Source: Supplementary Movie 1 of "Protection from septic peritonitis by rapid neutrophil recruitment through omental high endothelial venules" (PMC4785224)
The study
The authors use mouse models of acute peritonitis to study how neutrophils leave the blood and reach the abdominal cavity. They examine the greater omentum, a fatty, vascularised abdominal organ containing immune cell clusters called milky spots.

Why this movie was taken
It is part of the basic description of the omental circulation, using a surgical preparation for intravital microscopy. The omentum of an anaesthetised LysM-eGFP mouse was exteriorised and treated topically with TNFα 20 min before imaging. Brightfield (grey) shows the tissue, including the milky spot; green is GFP, with neutrophils brightly fluorescent (macrophages can be dimly green); red is a blood tracer marking the circulation. Single field of view. White outlines are drawn on the frames, but the caption does not explain them. There are 28 frames; the printed clock runs from 00:00 to 02:15, probably min:s (about 5 s per frame), though the units are not stated. Scale bar 50 µm.

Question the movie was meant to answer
Where in the omental circulation are neutrophils found soon after TNFα treatment, and how do they behave relative to the vessels there?

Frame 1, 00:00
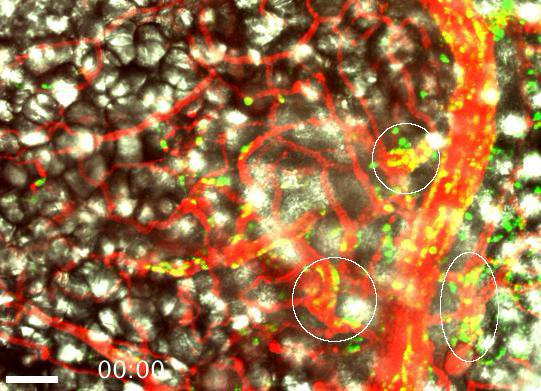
The omentum is fat threaded with capillaries that supply adipocytes, the packed round cells here, and the immune clusters called milky spots. Blood, marked by the tracer, fills a fine network around the fat and a wide trunk vessel, probably a collecting venule, though flow direction can't be read from one frame. In other tissues, TNFα makes venular endothelium display selectins and integrin ligands within minutes to hours, so passing neutrophils roll, arrest, crawl and eventually cross the wall. The movie asks where in this circulation that capture happens, and whether the cells stay put or move on.

About 20 min after TNFα, neutrophils are already abundant and unevenly distributed. Many LysM-eGFP-bright cells overlap the tracer, dotted along the trunk vessel and packed in short, curved vessels beside it, including the three outlined areas, and they line one feeder branch in a row. Most thin capillaries among the adipocytes hold few. This favours local retention in particular segments, but a still cannot separate adherent cells from slow-moving ones. Other GFP-positive cells lie off the tracer, especially in the tissue flanking the trunk; they may be neutrophils that have already emigrated, or dimmer resident macrophages. Overlap in projection also doesn't prove that a cell is inside the lumen.

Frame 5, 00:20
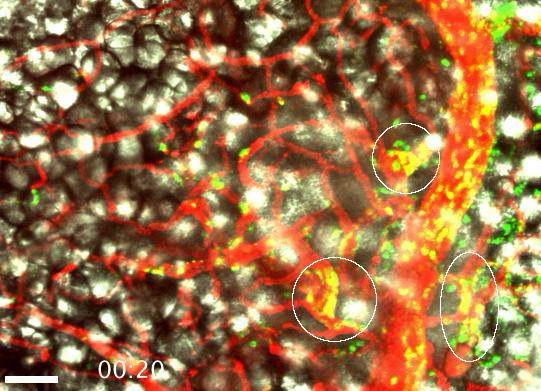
Neutrophils in the feeder branch divide between slow movers and a firmly held cell. The packed row breaks up within about 15 s, but its members do not travel together. An elongated neutrophil (or tight pair) at its upstream end stays exactly where it was at 00:00, while one clump steps about 15 µm toward the trunk between 00:10 and 00:15, then lingers. That step, about 3 µm/s if it is the same clump, hints that the branch drains to the trunk.

Inside the trunk, neutrophils rearrange completely between frames, many as chains of touching spots lined up with the flow. Each chain may be one rolling cell recorded repeatedly within a frame, as in a companion movie whose frames merge ten exposures. This movie's caption does not say so, but chains should not be counted as cells.

The outlined segments stay crowded. In the lower one, elongated cells along the outer edge and at the bottom of the bend keep their places while others shift, so holding and exchange probably coexist.

Far from the trunk, a lone neutrophil slides about 12 µm along a thin capillary and stretches into a bent rod, probably squeezed by the walls. Many GFP-positive cells flanking the trunk hardly move, as expected for tissue cells outside the flow.

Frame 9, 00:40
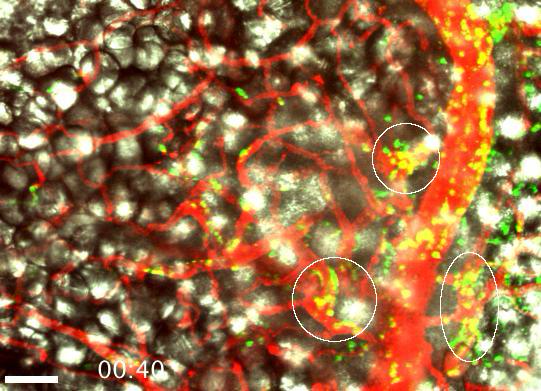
Neutrophils now separate into three behaviours: passing quickly, crowding locally and stopping. In the feeder branch, a continuous line some 80 µm long spans the trunk-side stretch at 00:35 and is gone 5 s later, while tracer still fills the lumen. Its rear must have moved at roughly 15 µm/s or more, so this is rolling or flow and may be only a few cells drawn out within one frame. The file of spots in a thin neighbouring capillary at 00:40 is spaced about 5 µm, closer than a neutrophil's width, so it is probably one moving cell recorded repeatedly. Upstream, the elongated neutrophil (or tight pair) has held its place for 40 s. It is probably arrested, by integrin adhesion or by wedging.

The outlined segments remain crowded, but not with a fixed mass. In the lower curved vessel a dense band breaks into separate rounded cells, while the elongated cells at its outer edge and at the bottom of the bend stay.

At the far edge of the fat, the capillary neutrophil reverses and starts back the way it came, so steady flow is not simply pushing it.

The lower trunk is sparser at 00:40. Many GFP-positive cells beside the trunk stay nearly still; no crossing of a vessel wall is visible.

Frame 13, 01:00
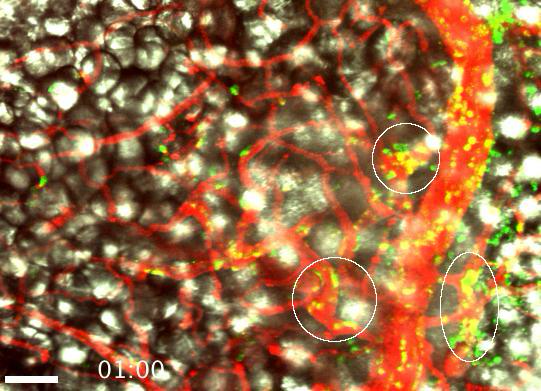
Neutrophil transit continues, while firm retention becomes clearer. The elongated neutrophil (or tight pair) upstream in the feeder branch has held its place for 60 s. Tracer fills the vessel around it and other neutrophils change position just downstream, so it isn't blocking the whole branch. That slightly favours adhesion over wedging, though an overlying narrow vessel could mislead.

At 00:45 a line of neutrophil signal turns from the feeder junction toward the lower outlined vessel, so these two vessels probably connect. At 00:50 another line fills the feeder's trunk-side stretch, then gives way to clumps.

At the far edge of the fat, the capillary neutrophil moves another 12 µm or so back, past the point it occupied at 00:00. Reversal at under 1 µm/s suggests crawling or oscillating flow rather than steady squeezing.

The outlined segments keep their crowds but diverge: the lower one becomes dense again by 00:55 and thins by 01:00, while its two elongated cells stay put; the segment across the trunk remains packed. Local density therefore rises and falls around held cells, consistent with exchange. The lower trunk partly refills. GFP-positive cells outside the tracer largely stay put, with no resolvable crossing.

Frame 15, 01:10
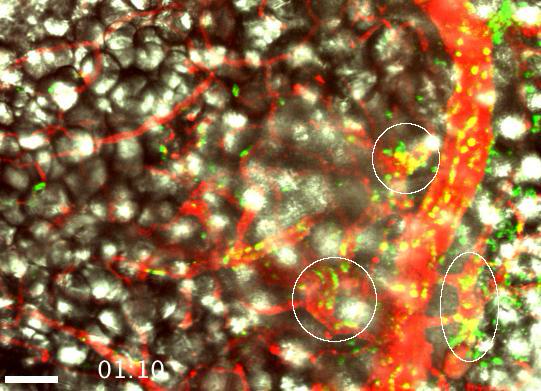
Neutrophils keep crossing the feeder branch in pulses, while the retained ones hold on. A group near the junction at 01:00 is followed by a near-continuous line along the trunk-side stretch at 01:05, then separate clumps at 01:10. Such lines also appeared at 00:35 and 00:50. Upstream of the junction the branch is almost empty apart from its held cell, so the passing neutrophils probably enter from another tributary at the junction. Each line may be only a few fast cells drawn out within a frame, so these may be single arrivals rather than group releases. The elongated neutrophil (or tight pair) upstream has stayed in place for 70 s, strengthening the case for arrest.

At the far edge of the fat, the capillary neutrophil reverses again, sliding about 6 µm back toward its starting bend. Crawling or pulsating flow explains this better than one-way squeezing.

The outlined segments stay occupied; the lower one thins, and the one across the trunk thins at one end but remains dense at the other.

Tracer fades from many thin capillaries at 01:10, yet GFP-positive cells along them stay visible. A slight focus shift is likely, so this isn't evidence of lost perfusion. No wall crossing is resolved.

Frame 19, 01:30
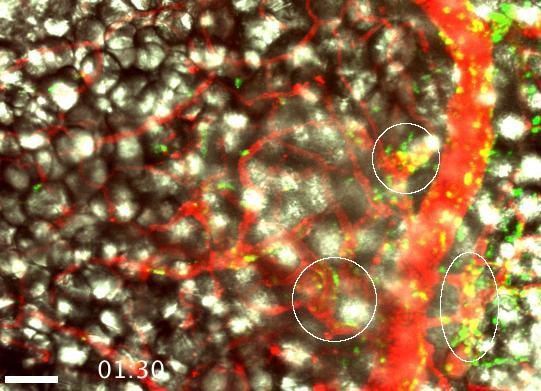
Neutrophil traffic falls while a few individuals stay anchored. The feeder's line of cells has mostly gone by 01:15, leaving a tracer-filled lumen. Only small groups follow, including a clump at the junction by 01:30, so supply to this branch is uneven. The elongated neutrophil (or tight pair) farther upstream has now held for 90 s, strongly favouring arrest.

The crowd in the lower outlined vessel largely clears. What remains is mainly the elongated neutrophil along the outer edge and another at the bottom of the bend, at positions occupied since 00:00. Moving and held cells thus shared this segment, and the moving ones have mostly gone. The other two outlined segments stay crowded, but one neutrophil separates from the segment across the trunk by 01:20 and pauses in the short vessel leading to the trunk.

The trunk looks sparser by 01:30, with many remaining neutrophils near its edges; wall contact is possible, but projection can't show it. At the far edge of the fat, the capillary neutrophil settles at its starting bend. Tracer returns to several thin capillaries together, supporting the earlier focus explanation. No wall crossing is resolved.

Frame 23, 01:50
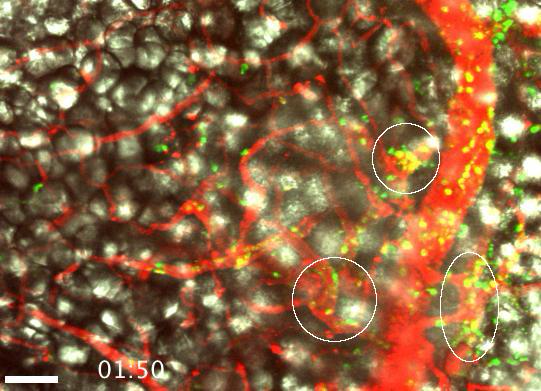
Arrest without blockage is now clearer in the feeder branch. The elongated neutrophil (or tight pair) upstream has held for 110 s, and at 01:50 a second neutrophil lies alongside it while tracer fills the lumen around both. A segment apparently wide enough for two cells abreast should not wedge one, so adhesion, probably through integrins, is more likely. Whether the newcomer will stop or is only slowing is unknown.

Nearby, neutrophils appear in a small tributary junction by 01:40 and are present there through 01:50, so cells also enter from other capillaries. At the main junction, clumps keep regrouping.

The lower outlined vessel is nearly clear except for its held cells: the elongated one along the outer edge and the one at the bottom of the bend. The other outlined segments remain occupied but thinner than in the first minute.

The middle trunk briefly refills at 01:50, yet the trunk as a whole carries roughly a quarter fewer neutrophil spots than at the start, so passing traffic has declined. From 01:45 a GFP-bright cell sits at the trunk's rim beside the tissue island. The neutrophil at the far edge of the fat bends but stays put. No wall crossing is resolved.

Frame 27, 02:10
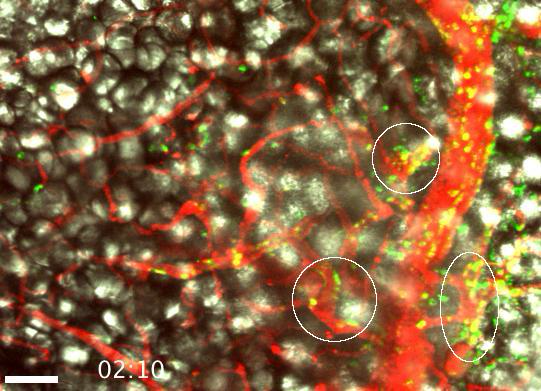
Retention and slow exit both show up around the outlined segments. Across the trunk, one neutrophil in the short vessel joining the segment to the trunk advances to the trunk's edge, about 17 µm in 20 s. At just under 1 µm/s it is far slower than the feeder's fast traffic, so it is probably rolling very slowly or crawling; in other systems, integrin binding slows selectin rolling [PMC8417109]. Its course suggests this segment drains into the trunk, losing cells singly.

The upstream feeder neutrophil (or tight pair) reaches 130 s in place. The newcomer beside it at 01:50 drifts about 7 µm along it and is gone by 02:05, so one cell passes where another holds. A new file lies just downstream by 02:10. In the lower outlined vessel, the elongated cell on the outer edge and the one at the bottom of the bend still hold.

At the trunk's rim, a GFP-bright cell keeps a thin tail toward the trunk from 01:50 to 02:05; at 02:10 what is probably the same cell lies wholly over the tracer-free tissue island, about 12 µm farther out, with a second cell nearby. This is the movie's best candidate for exit, but a cell moving above or below the trunk would look the same.

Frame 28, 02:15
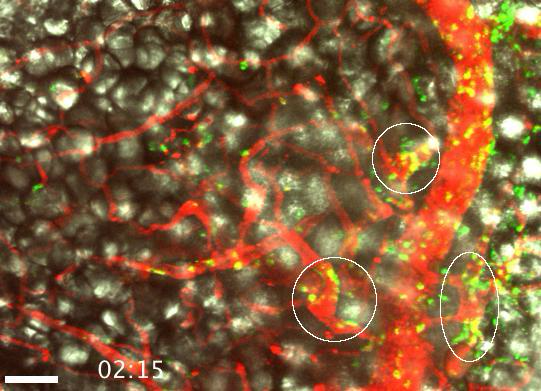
The lower outlined vessel is now seen clearly as part of a venule-like channel in which neutrophils are held. A tracer-filled lumen some 12–15 µm across links it to the feeder junction and widens inside the outline. The same channel was fainter before and nearby vessels change visibility in the same frame, so a focus shift probably sharpened it rather than flow suddenly opening it. The elongated neutrophil lies along the edge of this lumen, at a position occupied for all 135 s, now with another cell beside it. A lumen wider than a neutrophil should not wedge it, which favours adhesion to the wall.

The feeder's trunk-side line vanished along with its vessel, so its loss here says nothing about departure. The upstream neutrophil (or tight pair) still holds, 135 s in all, while the clump at the junction has separated.

Trunk neutrophils keep rearranging and the other outlined segments stay occupied, though less densely than at the start. The GFP-bright cells over the tissue island beside the trunk remain there. Over 2 min, the movie supports local venular retention alongside declining traffic; one possible exit is seen, but no wall crossing is resolved.

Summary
The omental circulation gathers blood from fine capillaries among the adipocytes into wider vessels and, probably, a collecting venule. By 00:00, about 20 min after topical TNFα, neutrophils already crowd short side vessels near this trunk while most fat capillaries hold few. Passing and held cells share these vessels. In the feeder branch a line of signal some 80 µm long clears within 5 s (00:35–00:40), implying roughly 15 µm/s or more, while an elongated cell or tight pair upstream stays in place for all 135 s. In the lower outlined vessel, positions on the outer edge and at the bottom of the bend stay occupied throughout, but the moving crowd largely clears after 01:10. The other two outlined segments thin yet stay occupied; one neutrophil leaves the segment across the trunk at just under 1 µm/s (01:50–02:10). Trunk traffic falls by roughly a quarter. Local adhesion on TNFα-activated endothelium would explain the held cells, though the adhesion molecules are inferred. Most GFP-positive cells beside the trunk hardly move.

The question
Partly answered. Soon after TNFα, neutrophils concentrate in the trunk and in short venule-like vessels beside it, including all three outlined areas, and are sparse in most fat capillaries (00:00, 00:40). Some pass quickly, some move slowly and some are held inside or against the vessels; the feeder neutrophil and the two held positions in the lower outlined vessel (00:00–02:15) show holding best. The outlined segments may be high endothelial venules: a companion movie with the same treatment shows neutrophils crowded in MECA-79-labelled milky spot venules, and a later study found that most neutrophils leave the omentum through such vessels [PMC11196655]. Here, no endothelial marker identifies them. One cell seems to move from the trunk's rim onto tracer-free tissue (01:45–02:15), but no wall crossing is resolved. Sampling at 5 s, projection, focus shifts and possible repeated images of one cell within a frame limit speeds and counts. Without an untreated comparison, the movie cannot show that TNFα caused the accumulation.

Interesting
First, the feeder neutrophil (or pair) stays put while another cell drifts past it at 01:50–02:00 and tracer fills the lumen. Adhesive sites may be patchy, or that cell unusually activated. Confidence is moderate; imaging faster in three dimensions, with blocking antibodies to LFA-1 or Mac-1, would test adhesion against wedging.

Second, lines of neutrophil signal cross the feeder's trunk-side stretch at 00:35, 00:50 and 01:05, although the branch upstream of the junction is almost empty at 01:05. Cells may enter in groups from another tributary, or each line may be one or a few rolling cells drawn out within a frame. Confidence is low; continuous imaging at a fixed depth with flow tracer beads would separate these.

Third, a lone neutrophil at the far edge of the fat slides about 12 µm along a thin capillary, reverses past its starting point by 01:00, returns, and stays put from about 01:20 to 02:15. It may be crawling, moved by oscillating flow, or finally trapped or adherent. Confidence is high for the reversals, if it is one cell, and low for the cause. High-resolution imaging with a luminal endothelial label and local red-cell velocity could distinguish these.

